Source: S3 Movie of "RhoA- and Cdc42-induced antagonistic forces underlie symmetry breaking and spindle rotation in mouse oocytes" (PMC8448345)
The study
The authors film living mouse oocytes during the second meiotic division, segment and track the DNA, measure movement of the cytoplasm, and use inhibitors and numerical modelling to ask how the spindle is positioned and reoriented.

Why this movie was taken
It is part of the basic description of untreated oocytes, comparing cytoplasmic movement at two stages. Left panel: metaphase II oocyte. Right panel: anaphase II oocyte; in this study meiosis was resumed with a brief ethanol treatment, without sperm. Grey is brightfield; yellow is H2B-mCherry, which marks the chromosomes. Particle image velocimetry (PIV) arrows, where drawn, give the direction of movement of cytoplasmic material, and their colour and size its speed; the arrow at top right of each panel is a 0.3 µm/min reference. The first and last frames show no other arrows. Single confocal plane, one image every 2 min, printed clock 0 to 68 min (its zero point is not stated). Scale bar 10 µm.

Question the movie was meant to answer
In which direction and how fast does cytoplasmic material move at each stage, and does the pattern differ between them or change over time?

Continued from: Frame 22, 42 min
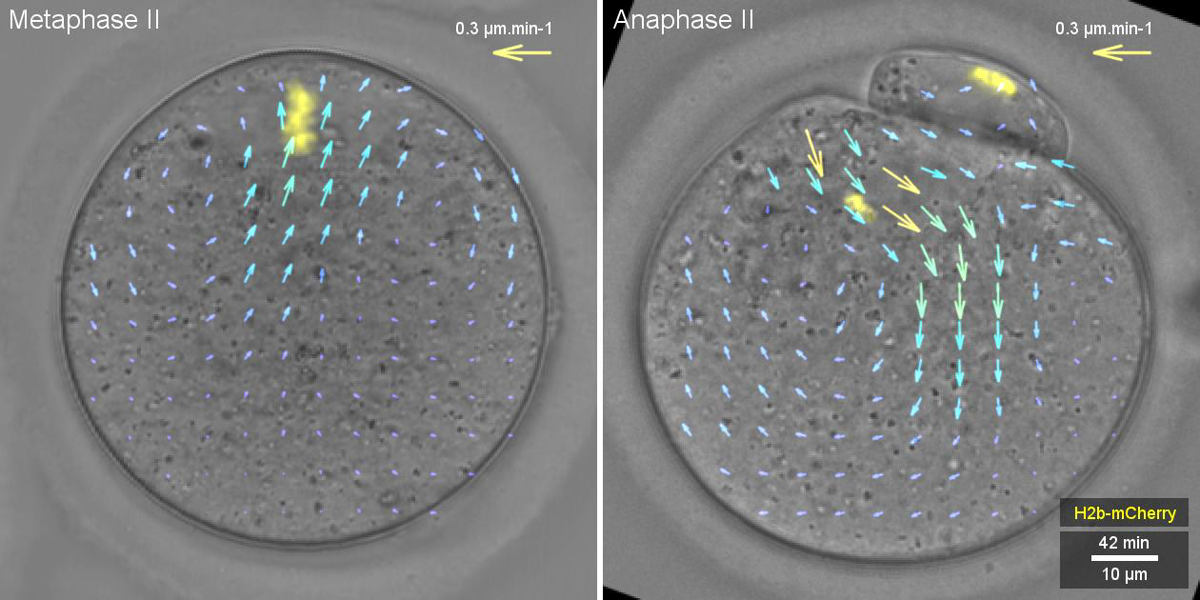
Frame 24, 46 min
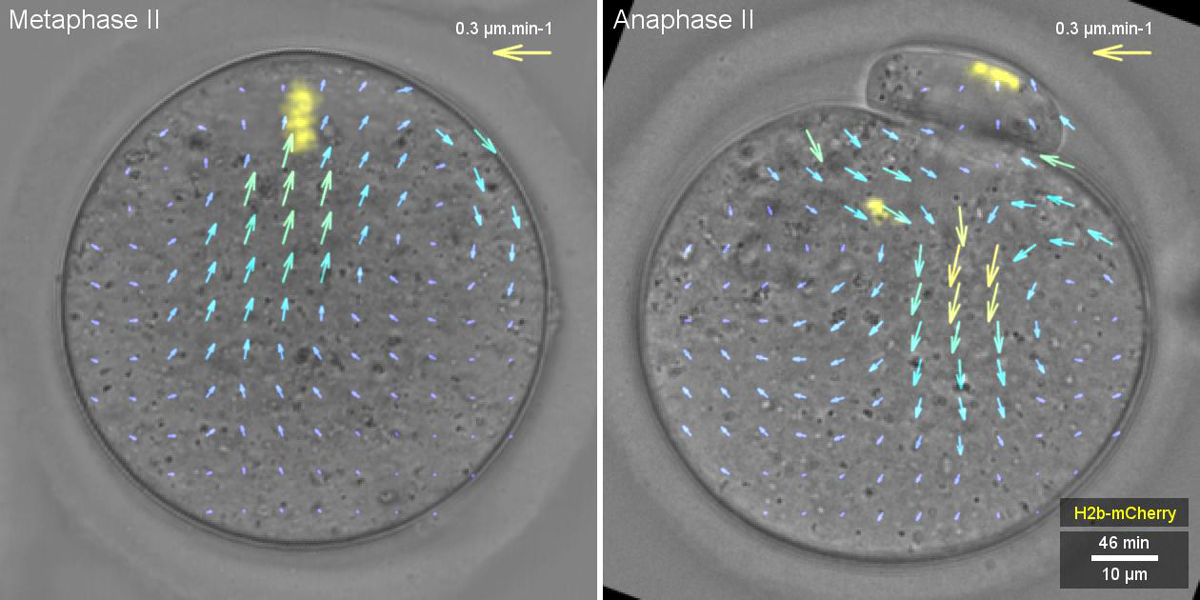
The activated egg now feeds its inward jet from both sides of the forming polar body's neck instead of mainly from the losing bulge. Flow beneath that nearly flattened bulge weakens and turns to run parallel to the new boundary, while cytoplasm under the far shoulder streams in faster, at roughly 0.15-0.2 µm/min. That shoulder draws in by about 1 µm, which fits contraction spreading around the neck. The jet's fastest zone, now 0.2-0.25 µm/min, shifts beneath the neck and points straighter into the egg.

The spindle turns from about 42° to 48°. The inner H2B-mCherry set moves almost 3 µm sideways but hardly deeper, while the outer set rises under 1 µm. The sets end slightly closer, near 27 µm apart, perhaps from neck constriction or tilt out of plane. The inner chromatids travel about 0.7 µm/min. Granules beside them move the same way at only about 0.3 µm/min, faster than the smoothed arrows show but roughly half the chromatids' speed. Drag may therefore help, but fluid slower than the chromatids cannot be pulling them along by itself; spindle or furrow forces fit better.

The arrested egg's stream strengthens to nearly 0.2 µm/min, its return flow mostly along one flank; its plate stays put.

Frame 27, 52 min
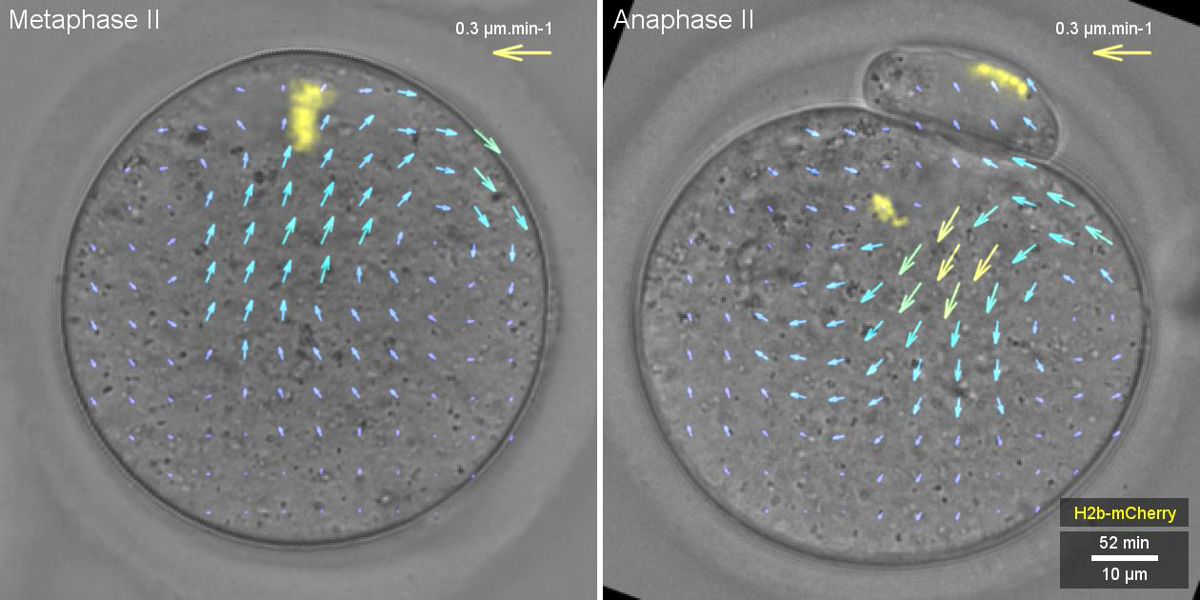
The activated egg has almost finished turning its spindle and is closing the polar body neck. The tilt holds near 48-49° with the sets still about 26 µm apart, and the inner H2B-mCherry mass stays nearly still after 48 min, although a short tail appears on it. Measured against the polar body's base, the spindle stands at about 60°, enough to place one set on each side. A dark boundary now extends almost across that base, probably the membrane ingressing; this view cannot show whether the last bridge is sealed.

Inflow from the resorbed bulge fades to about 0.05 µm/min, so cytoplasm enters mainly from the far shoulder, peaking near 0.2 µm/min at 50 min. The jet stays at 0.2-0.25 µm/min but slants beneath the inner chromatids without carrying them, and its deep end weakens. Late neck contraction on the far side probably drives this flow.

The arrested egg's stream drops to about 0.15 µm/min and bends toward its one-sided return loop; its plate shifts at most 1 µm that way, untilted.

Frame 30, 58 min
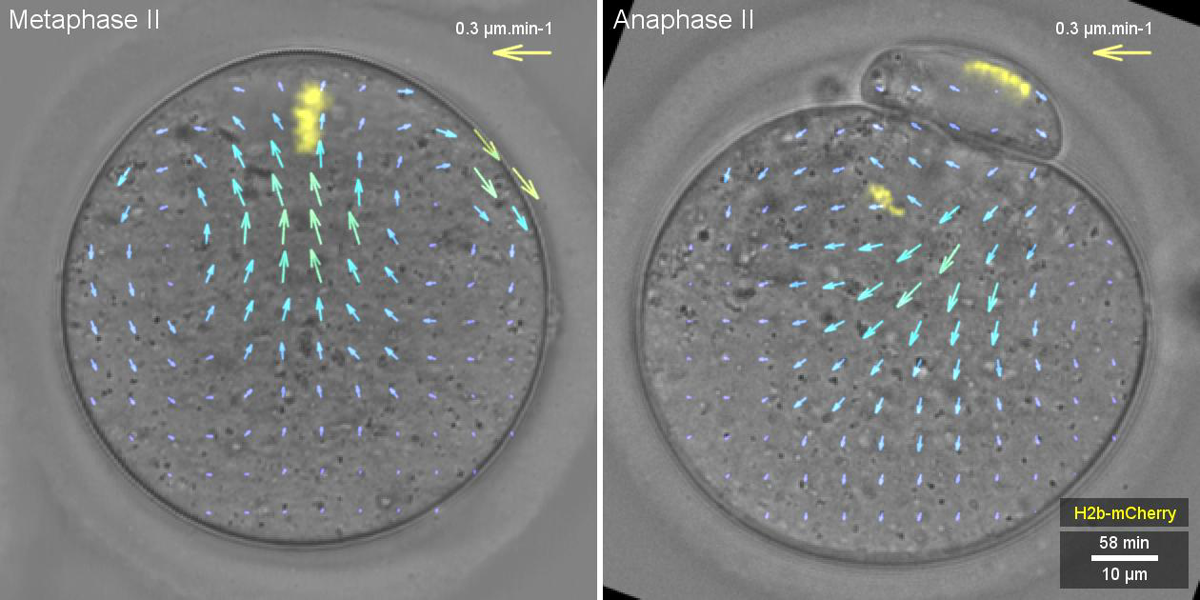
The activated egg has finished sorting its chromatids and is winding down its cytokinetic flow. One H2B-mCherry set lies inside the polar body and the other in the egg, about 25-26 µm apart, and the dark boundary spans the base. The inner set drifts about 1.5 µm back toward the cortex, easing the tilt by about 4°, so rotation has not merely stopped but slightly reversed, perhaps as spindle tension or the remaining midzone pulls on that set.

Inflow beneath the far shoulder stays near 0.2 µm/min until 54 min, shifts deeper, and has largely died by 58, as expected if neck contraction there is ending. Flow under the resorbed bulge no longer enters the egg. The drawn jet weakens to under 0.2 µm/min but persists. Because the arrows are smoothed over time they probably lag: granules compared between successive frames still move inward around 54-56 min but hardly at all by 58. Far-side contraction therefore remains a sufficient explanation, with the flow stopping as the neck closes.

The arrested egg's stream strengthens to nearly 0.2 µm/min, straightens and returns along both flanks; its plate stays untilted.

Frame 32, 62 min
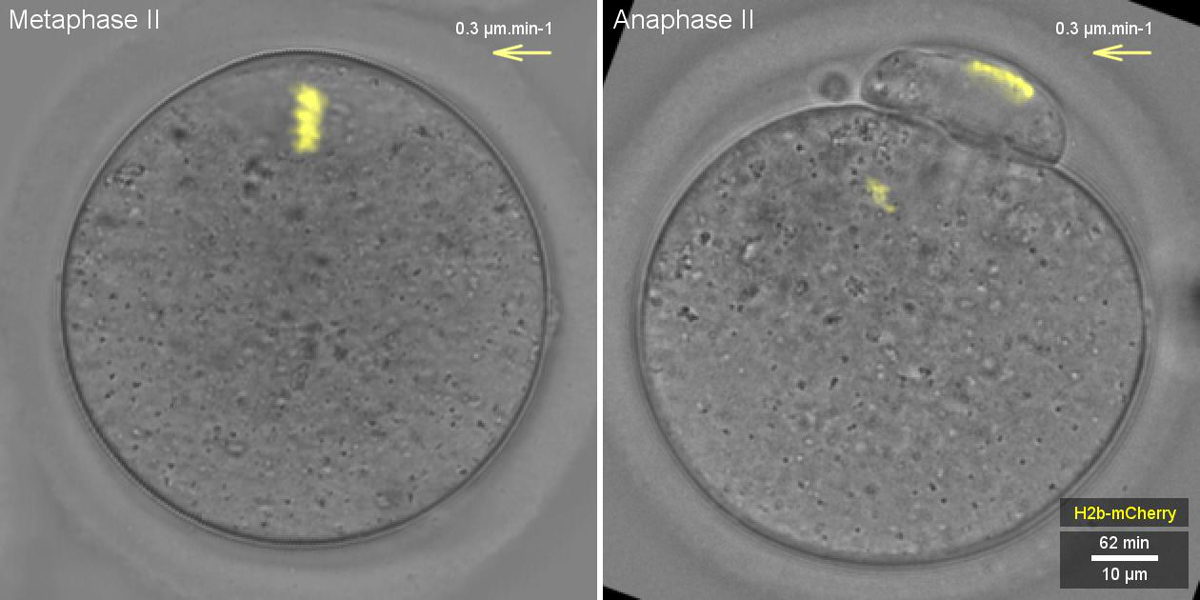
The activated egg is leaving its cytokinetic state, with its inward flow nearly gone. By 60 min the drawn jet falls from under 0.2 to roughly 0.12 µm/min and shrinks to a patch beside and below the inner chromatids. Nearer the polar body, weak flow runs sideways or toward the cortex. Granules compared from frame to frame show no sustained inflow above about 0.1 µm/min, so the remaining arrows probably carry over earlier movement. This fits declining contractile force at a nearly finished neck, though the plane cannot show whether abscission is complete. No arrows are drawn at 62 min.

The inner H2B-mCherry mass dims and looks thinner while the polar body set stays bright. Bleaching alone would dim both, so the inner set is probably leaving the focal plane; early decondensation is possible. It shifts about 1 µm further toward the cortex, and the spindle axis eases back by another 3-5°.

The arrested egg's stream eases to about 0.15 µm/min and its cortical return slows too, as expected for one connected circulation. Its plate stays untilted at 62 min.

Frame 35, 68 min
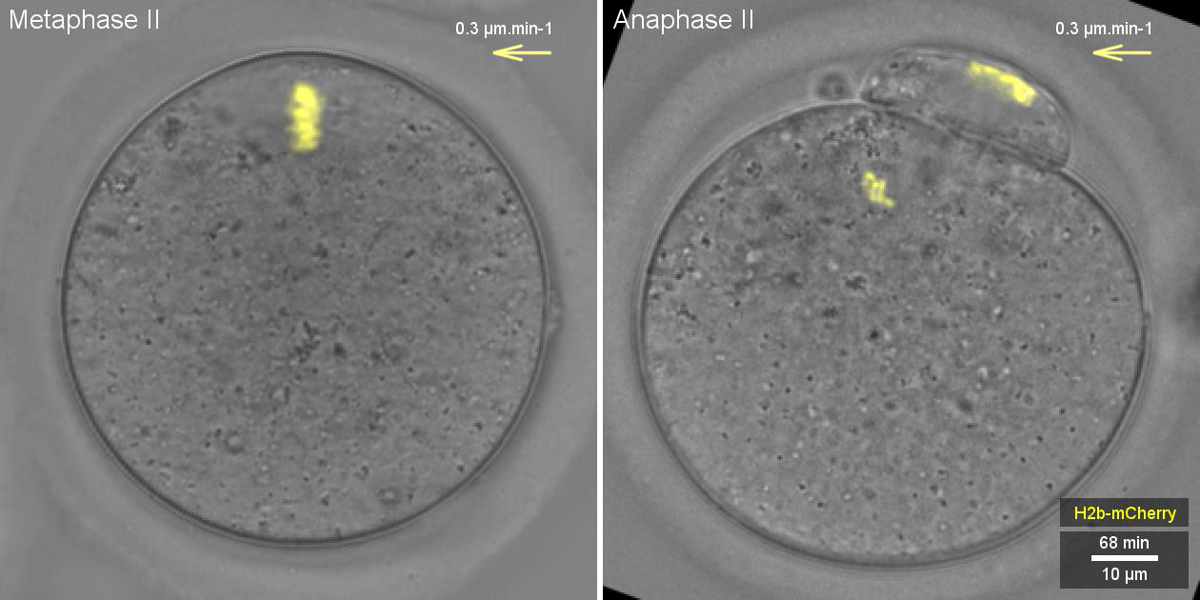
The activated egg has essentially completed the unequal division and now holds its products in place. The boundary beneath the polar body straightens from a notched line into a nearly continuous one, as expected when a contractile neck finishes and membrane tension evens out. A single plane still cannot prove abscission.

The inner H2B-mCherry set brightens again and resolves into distinct condensed strands, so its dimming at 62 min was mostly a focus effect, not decondensation; no pronucleus has formed. It drifts about 1 µm further toward the cortex with the sets still about 25 µm apart, easing the line between them to just under 40°. Residual spindle tension is a possible cause. The polar body set stays against the outer membrane and thickens at one end.

The two eggs now differ most in their flow. No arrows are drawn, but granules can be compared between frames: the activated egg shows no steady inward stream above about 0.1 µm/min, consistent with its driving contraction having ended, whereas the arrested egg's granules still rise toward the spindle at about 0.2 µm/min and return along the flanks. The arrested egg keeps its plate near the cortex and untilted, so streaming over this hour never turned its spindle.

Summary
A mouse egg must discard one chromatid set in a small polar body, so an anaphase spindle lying parallel to the cortex has to rotate. The activated egg lengthens its spindle from about 6 to 28 µm by 32 min, probably through midzone sliding. By 12 min a one-sided furrow ingresses between two bulges and cytoplasm flows inward. Rotation becomes clear by 18 min and continues after furrow deepening (26 min) and elongation (32 min) stop, reaching about 50° at 48-52 min. The inner set sinks and its bulge is resorbed (32-46 min), probably because its cortex loses the chromatin signal; the outer lobe becomes the polar body. Its boundary spans the base by 58 min, though abscission is not proven. The arrested egg streams toward its spindle throughout, consistent with actin flow away from a cortical cap, and its plate never tilts. Cortical forces and spindle forces are inferred here, since neither actin, myosin nor microtubules are labelled; in other eggs, blocking myosin II prevents rotation (PMC3179692).

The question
The movie clearly shows direction and approximate speed in one egg per stage. In metaphase, cytoplasm rises toward the spindle and returns along the cortex, weakly at first and then at up to about 0.2 µm/min (from 26 min); direction persists while strength and favoured side vary. In anaphase, early one-sided drift (8 min) gives way to an inward jet, opposite to the metaphase stream, drawn at up to 0.3 µm/min (14-22 min). Its return flow becomes lopsided; its sources then shift to the collapsing bulge (32-42 min) and the far shoulder (46-54 min). The arrows appear averaged over time: granules compared frame to frame peak near 0.6 µm/min in the jet (12-16 min) and again under the bulge (38-42 min), and anaphase inflow is no longer detectable from about 58-60 min although arrows persist to 60 min. Metaphase streaming continues to the end. In another movie of this study, adding a ROCK inhibitor to block furrow ingression in Cdc42-inhibited eggs prevented the flow reversal, which ties the jet to ingression. A single plane misses out-of-plane flow, and 0-6 and 62-68 min lack arrows.

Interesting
1. The sinking set first moves against neighbouring flow (18-26 min), then with it but about twice as fast (38-46 min). Drag may help late, while the bulge empties, but is unlikely to be the main driver of rotation; moderately sure, as flow close to the spindle is hard to measure. Test: image microtubules and flow in three dimensions, and laser-cut the midzone during rotation.

2. The losing bulge collapses as its chromatids sink. Its cortex may need nearby chromatin to keep its actin domain, and collapse may make the choice irreversible. In another egg of this study with F-actin labelled, the losing bulge loses most of its cortical F-actin as it flattens while the outer lobe keeps it, and chromatin-derived Ran-GTP is known to maintain such domains (PMC3690527). That supports relaxation, without proving cause in this egg. Test: perturb Ran or Cdc42 locally during rotation.

3. After rotation, the egg's set drifts about 3 µm back toward the cortex and the tilt eases from about 50° to just under 40° (52-68 min). Residual spindle tension could pull it, or inward forces may have ended. I am fairly sure of the drift, but less of the tilt, because the set changed focus. It need not be general: another egg of this study, with microtubules labelled, kept tilting to the end of its recording. Test: track both sets in three dimensions and sever the midzone after 52 min.

